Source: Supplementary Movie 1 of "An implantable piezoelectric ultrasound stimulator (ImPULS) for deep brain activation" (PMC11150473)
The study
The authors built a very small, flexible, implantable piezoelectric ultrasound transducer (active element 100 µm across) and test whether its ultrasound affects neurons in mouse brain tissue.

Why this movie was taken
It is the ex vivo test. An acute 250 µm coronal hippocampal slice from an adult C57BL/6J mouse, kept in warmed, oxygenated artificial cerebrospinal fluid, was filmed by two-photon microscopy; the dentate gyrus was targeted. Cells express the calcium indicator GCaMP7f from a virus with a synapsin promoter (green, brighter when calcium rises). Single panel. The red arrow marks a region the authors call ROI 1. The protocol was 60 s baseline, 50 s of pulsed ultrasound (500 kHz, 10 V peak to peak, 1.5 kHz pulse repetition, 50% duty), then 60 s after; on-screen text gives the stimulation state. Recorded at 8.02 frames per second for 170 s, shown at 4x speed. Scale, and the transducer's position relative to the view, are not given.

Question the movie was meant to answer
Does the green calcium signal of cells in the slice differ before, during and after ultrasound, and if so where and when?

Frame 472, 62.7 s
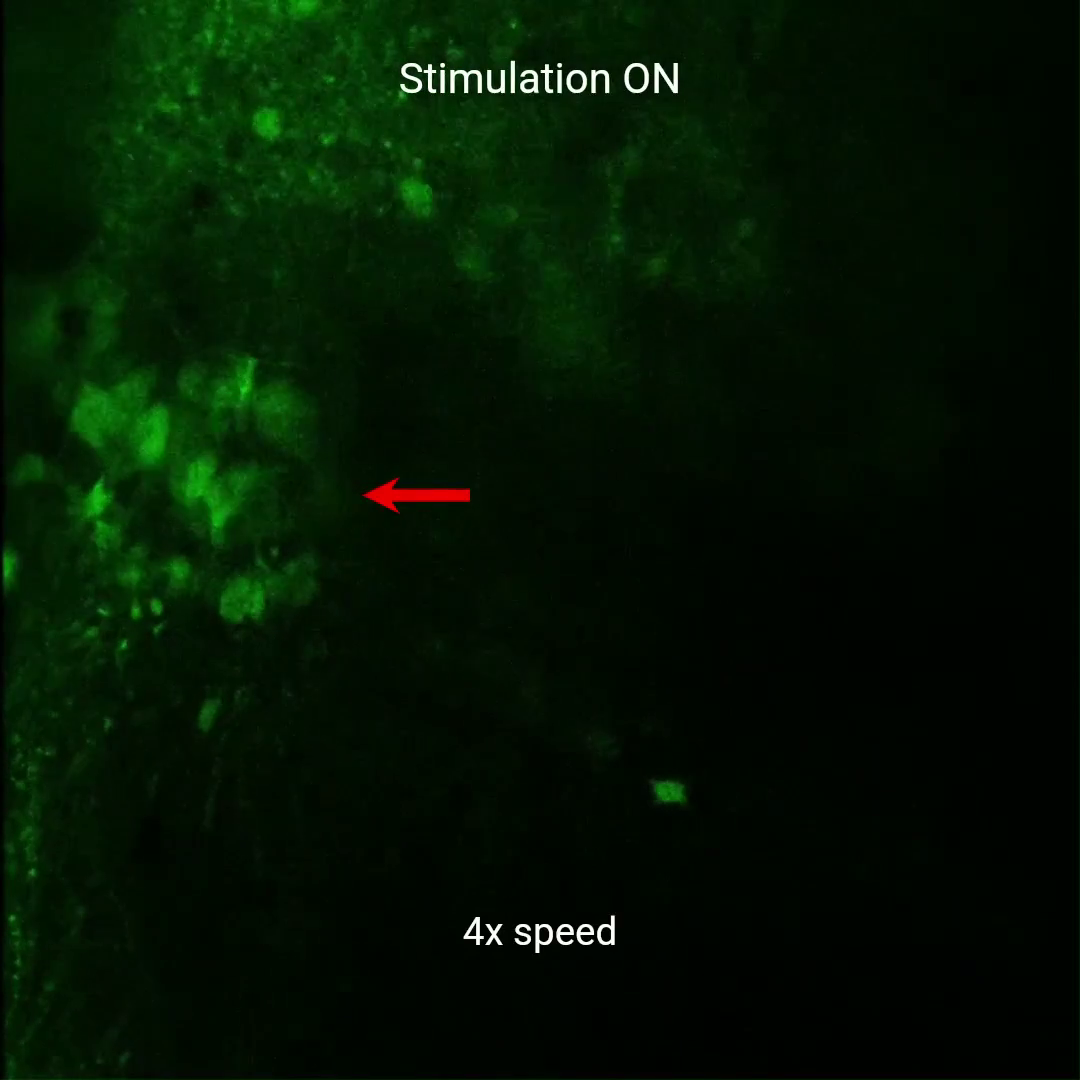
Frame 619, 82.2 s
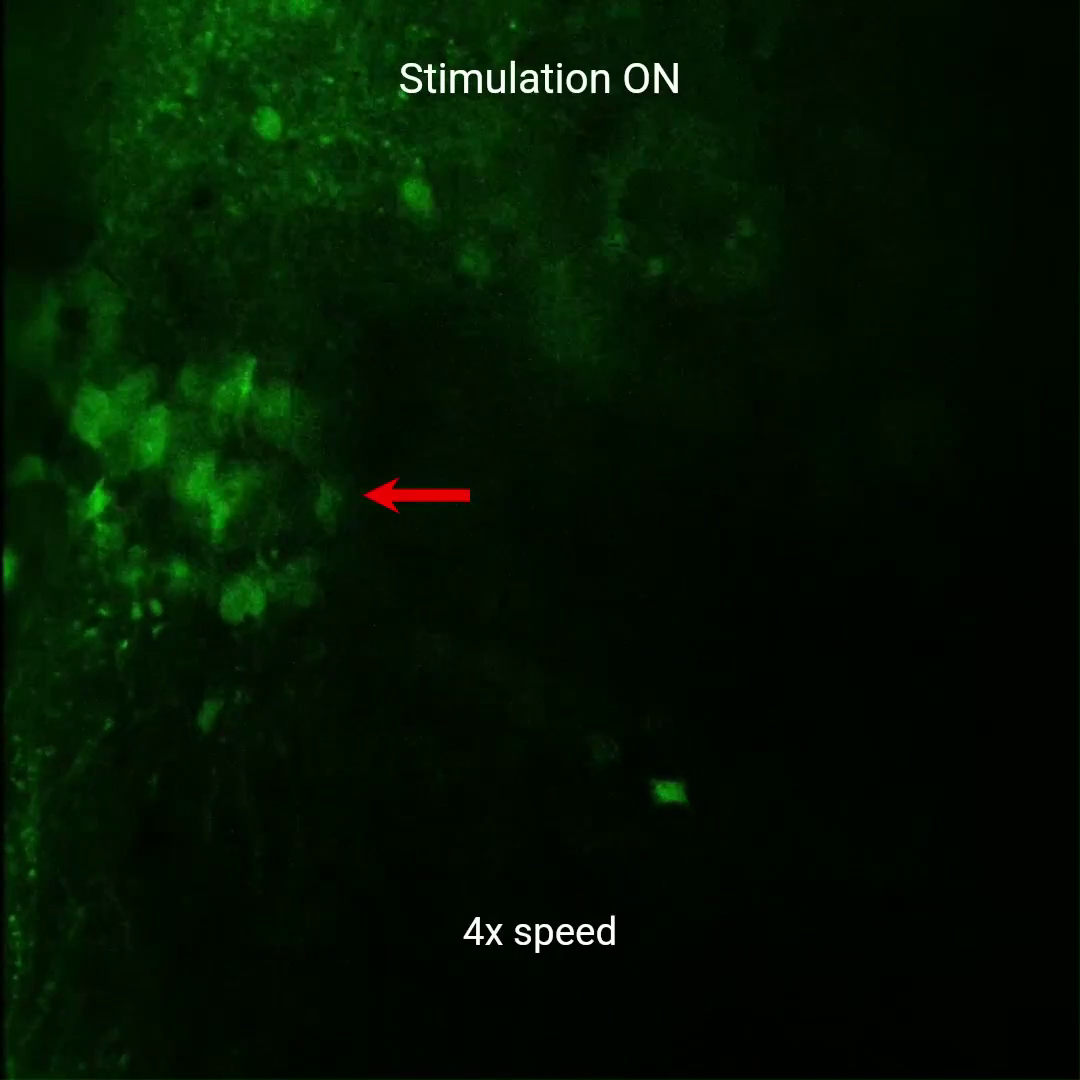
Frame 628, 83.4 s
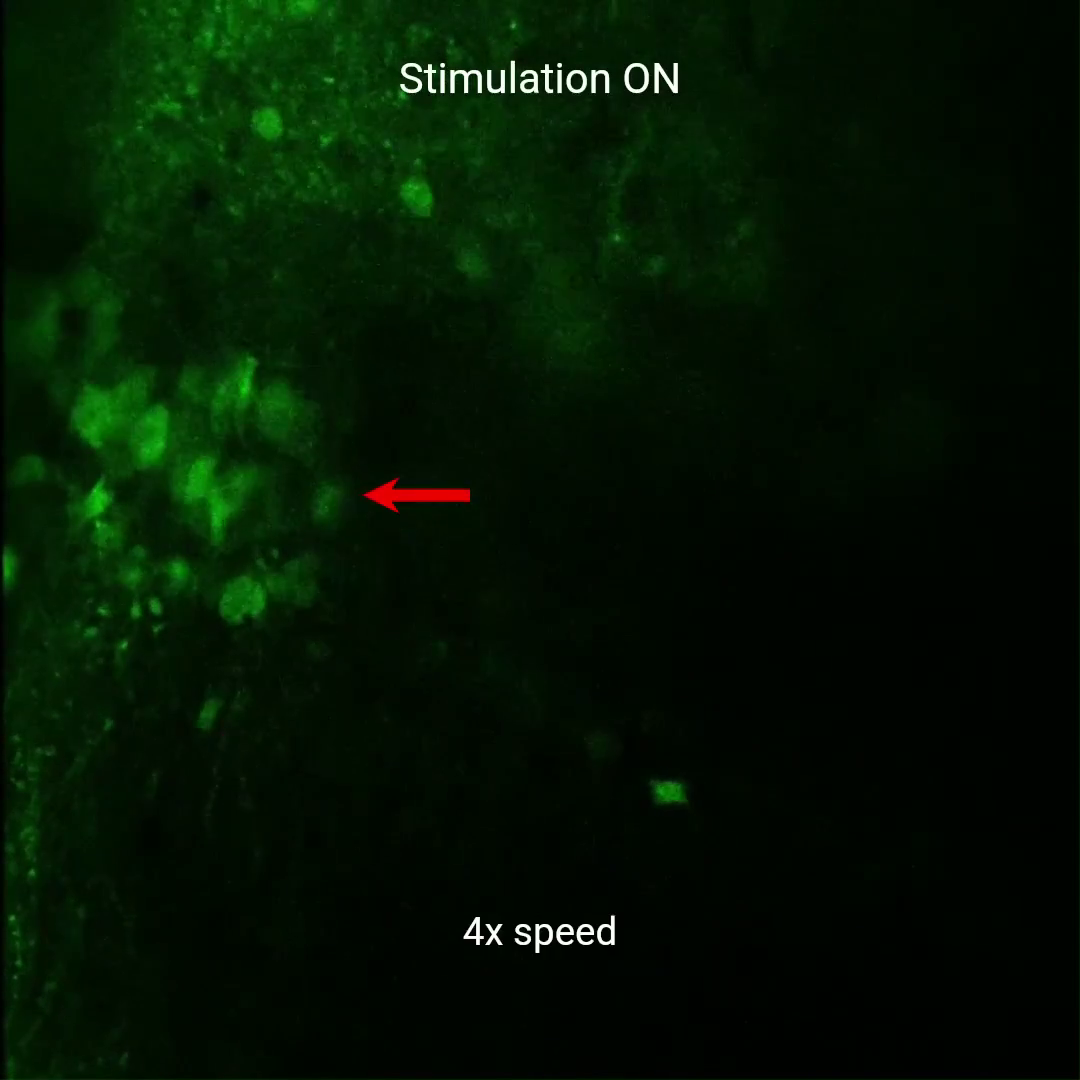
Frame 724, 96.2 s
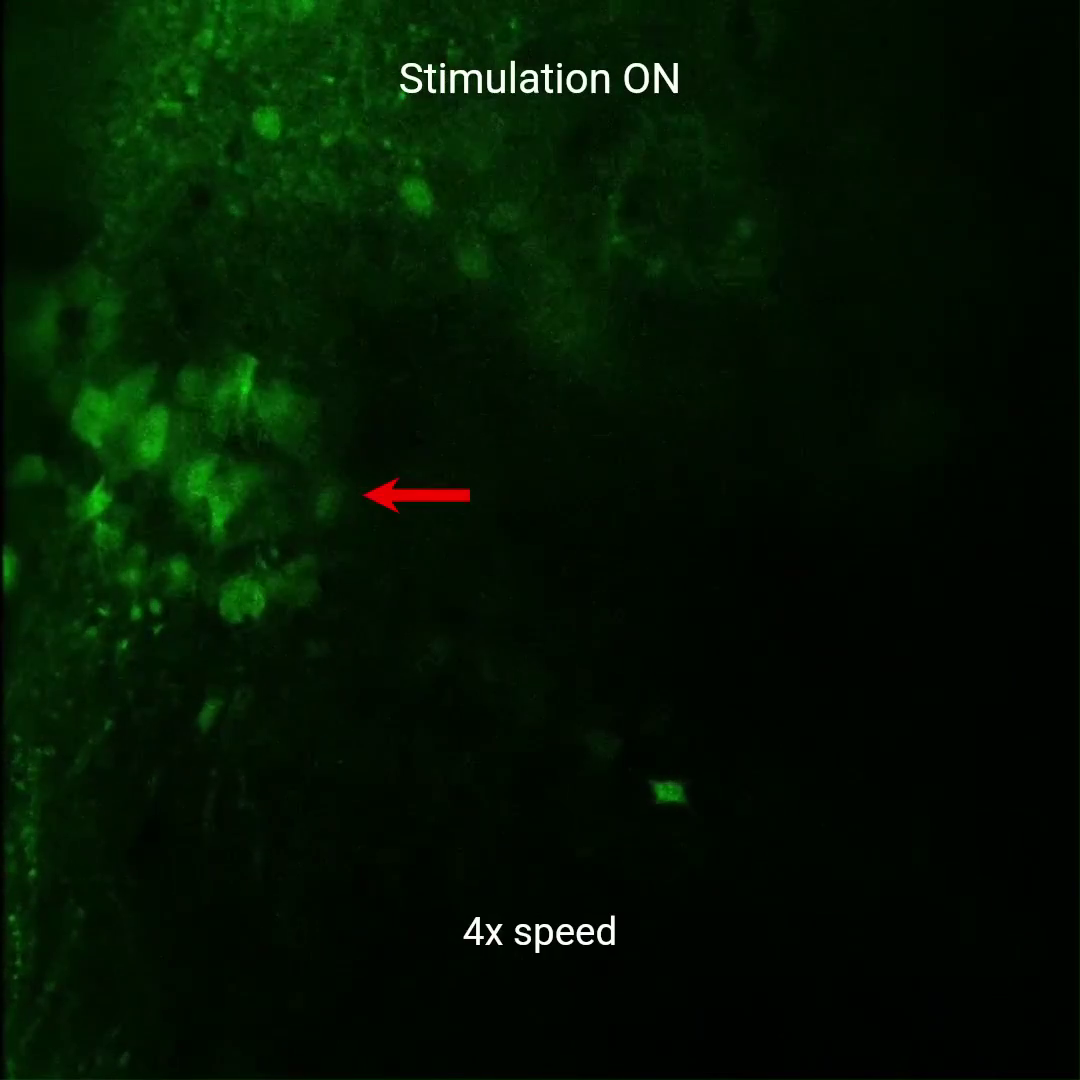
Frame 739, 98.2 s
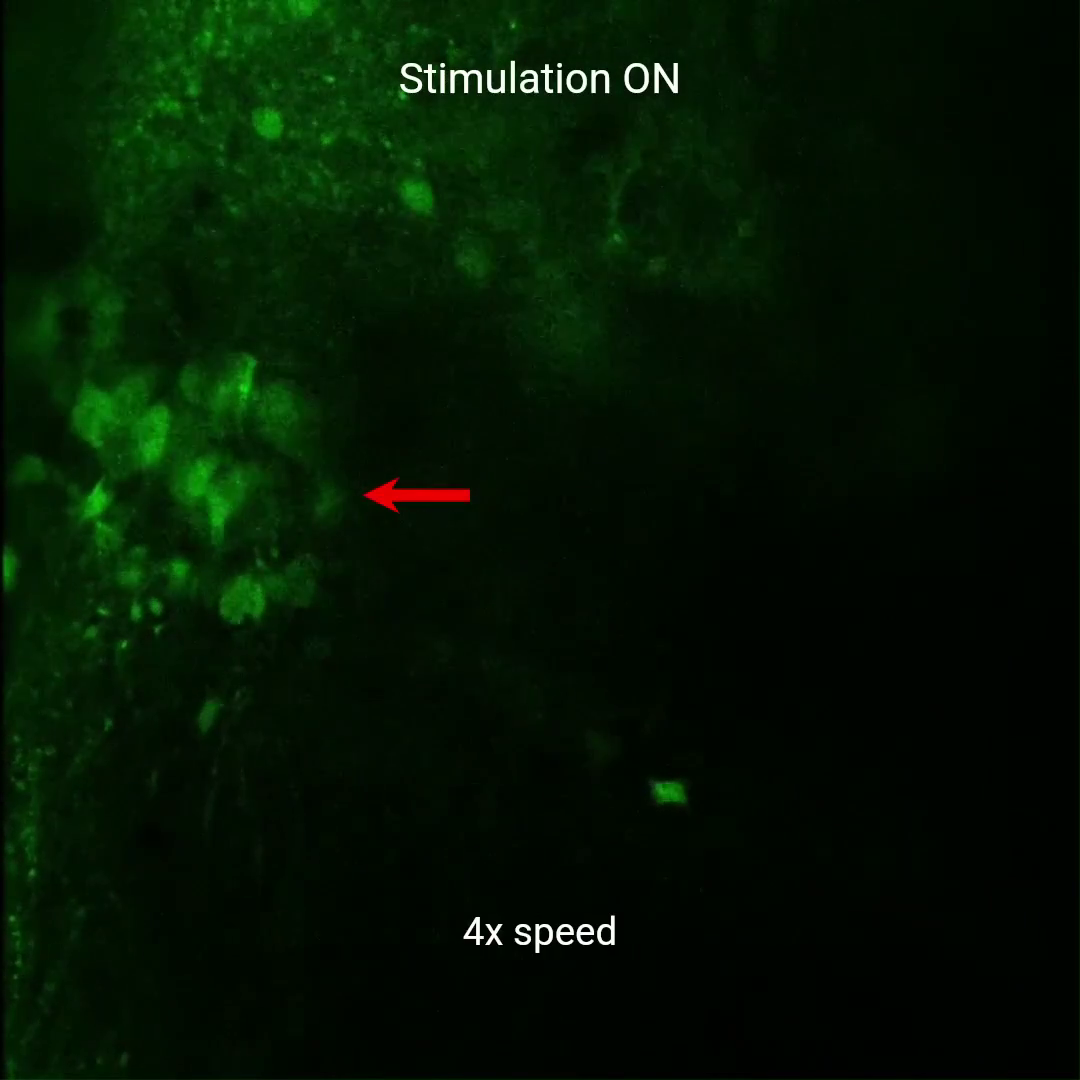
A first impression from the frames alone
One dim cell brightens about 16 s into ultrasound, with no response at onset. Seen: the site is flat through baseline and the first 15 s of pulsing. It leaves baseline by about 76.6 s and climbs smoothly to nearly twice its resting brightness at 83.4 s, without a matching jump in its neighbours. Known: GCaMP7f reports strong firing within a fraction of a second, and cultured neurons responded to ultrasound after about 0.2 s [PMC8789820]. Inference: direct channel gating at onset is unlikely. Something may have to accumulate to a threshold, such as mild heating, extracellular potassium, transmitter from unlabelled glia, or loss of inhibition. A spontaneous event, or a soma moved into focus, would also fit a single trial.

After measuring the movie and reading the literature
One cell brightens 15 s into ultrasound
In a single recording of a brain slice, one dim cell began to brighten about 15 s after ultrasound started and had only partly faded a minute after it stopped; the authors already describe and plot this, and one run without a sham cannot show that the ultrasound caused it.

No sham, repeat or structural marker exists for this experiment, so what follows is 1 cell in 1 trial.

The dim cell at the arrow tip really does brighten. It is flat through baseline and early stimulation, then rises from 74.5 ± 0.2 s, about 14.5 s after the text turns ON. It peaks at 83.7 s at 1.7-1.8 times its resting brightness. On one before/after measure it gains 105%; the largest of 326 other sites gains 9%. Over the whole recording only 1 of 729 distant sites ever exceeds 25%, and that site, ROI 2, was climbing before ultrasound began.

Sideways drift predicts at most a 1% change here, and neighbours show no jump in sharpness. Movement into focus is not excluded. The bright patch shifts about 14 px and shrinks as it rises, its right edge leads the core by 1.2-3.9 s while the left side is inconsistent, and other spots brighten slowly before stimulation. I favour a slow calcium load (inference).

The link to ultrasound is weak. Nothing happens at onset, and fading starts while ultrasound is on with no detectable change at switch-off. Sites brightening by over 10% are not clearly commoner during stimulation. The authors put the cells about 100 µm above the device, where their pressure curve reads roughly 6 kPa, against 100 kPa near its surface. A random single event would fall in the window 29% of the time (inference). In its favour, ROI 3 rises 6-12% at the same time and no event of this size occurs with ultrasound off.

Of the first reader's triggers, slow heating is disfavoured: the measured temperature steps within seconds. Potassium, glial transmitter and loss of inhibition are untested. 'No response at onset' is seen; 'something accumulates to a threshold' is not shown.

The source paper already reports this: a change about 15 s after stimulation begins, peaking 9 s later, blamed on dissolved gas, and plotted in Supplementary Fig. 18c. Its traces were manually chosen. The nearest other study I opened, with similar ultrasound in mouse slices, found a rise in the first 20 s bin (PMC7501284), which could hide such a delay; cultured neurons responded in about 0.2 s (PMC8789820).

What is left as new is a one-sided start in one cell. The finding is real, published and of unknown cause, so I score it low. Interleaved sham trials with a structural marker would decide it.

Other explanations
Together with the ultrasound routes these sum to about 1.

1. Spontaneous or injury-related calcium load coincident with stimulation: about 0.47. For: no time-lock at onset or offset, slow recovery, single event. Against: no other event this size in 729 distant sites, but 170 s is short.

2. Delayed ultrasound effect through an accumulating factor (extracellular potassium, glial transmitter, loss of inhibition, calcium store): about 0.2. For: in the window; ROI 3 is concurrent. Against: decay starts while ultrasound continues; low pressure at this distance.

3. Slow heating to a threshold: about 0.02. The device's 50% duty step, about 0.12-0.15 °C, is nearly complete within seconds (Supp. Fig. 15a). Fig. 2h also shows a fast step, but its axis is minutes.

4. Cavitation or gas delay, the authors' suggestion: about 0.03. Not testable here; degassing had no effect in culture (PMC8789820).

5. Fluorescent material or soma moved into focus, or the cell changed shape: about 0.26. For: moving centre, shrinking area, one-sided start; small-dot sharpness falls about 10%, a debris-like spot gains 43%, ROI 2 gains 19% before stimulation where lateral drift predicts 3%. Against: these are gradual; no step in neighbours at 75-84 s; partial reversal.

6. Display scaling, pickup or bleaching: about 0.02. Background and neighbours flat at 60, 75 and 110 s.

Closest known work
Nearest: PMC11150473 (opened, source): the same event and timing, plotted and discussed. Left as new: only the right-edge lead, from 1 cell.

PMC7501284 (opened passages): 500 kHz, 100 kPa, 1,500 Hz repetition, GCaMP6s mouse slices. Same: slice calcium increase, low response rate (29%). Differs: motor cortex, lower total duty cycle, event counts in 20 s bins with the significant rise in the first bin; no single-cell 15 s latency in the passages read. A 15 s delay would fit inside that bin.

PMC8789820 (opened passages): cultured neurons respond after about 200 ms, maximum about 1.7 s; no dependence on degassing. Differs: different, focused transducer; much faster.

PMC2568804 (opened passages): ultrasound evokes calcium transients in slice-culture neurons and glia; no such delay in the passages read.

PMC13159160 (opened passages): sparse (<1.5%) ultrasound-responsive neurons in vivo; sparseness similar, many trials, no 15 s delay in the passages read.

PMC11004293 (abstract only): pulsed ultrasound suppresses activity via astrocytes and ambient GABA; opposite sign.

PMC8998891 (opened passages): calcium up about 10 s after a scratch injury in culture; possible analogue, no ultrasound.

PMC1950097 (opened passages): no measurable delay of calcium at the nuclear envelope, which speaks against a nuclear-barrier reading of the lag.

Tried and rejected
- Rigid lateral drift: predicts at most +1% at this cell. It also fails to predict ROI 2's rise, so some unmodelled focal or non-rigid change, or signal, exists there.
- A response at onset: no step; at most a very small ramp from 66.6 ± 2.4 s.
- Slow heating: measured temperature steps fast.
- Repeats or pickup: none.
- A population effect: no clear excess of sites brightening over 10% while ON.
- 'Whole rim before core' (my first version): not robust to box placement; narrowed to the right-hand edge.
- 'One steady decay': not so; a quick part precedes a slow one.
- Nuclear entry delay: not supported by PMC1950097.
- A relative-rise map dominated by dark pixels was replaced by tissue-masked scans.
- Searches for delayed ultrasound calcium responses: no closer match.

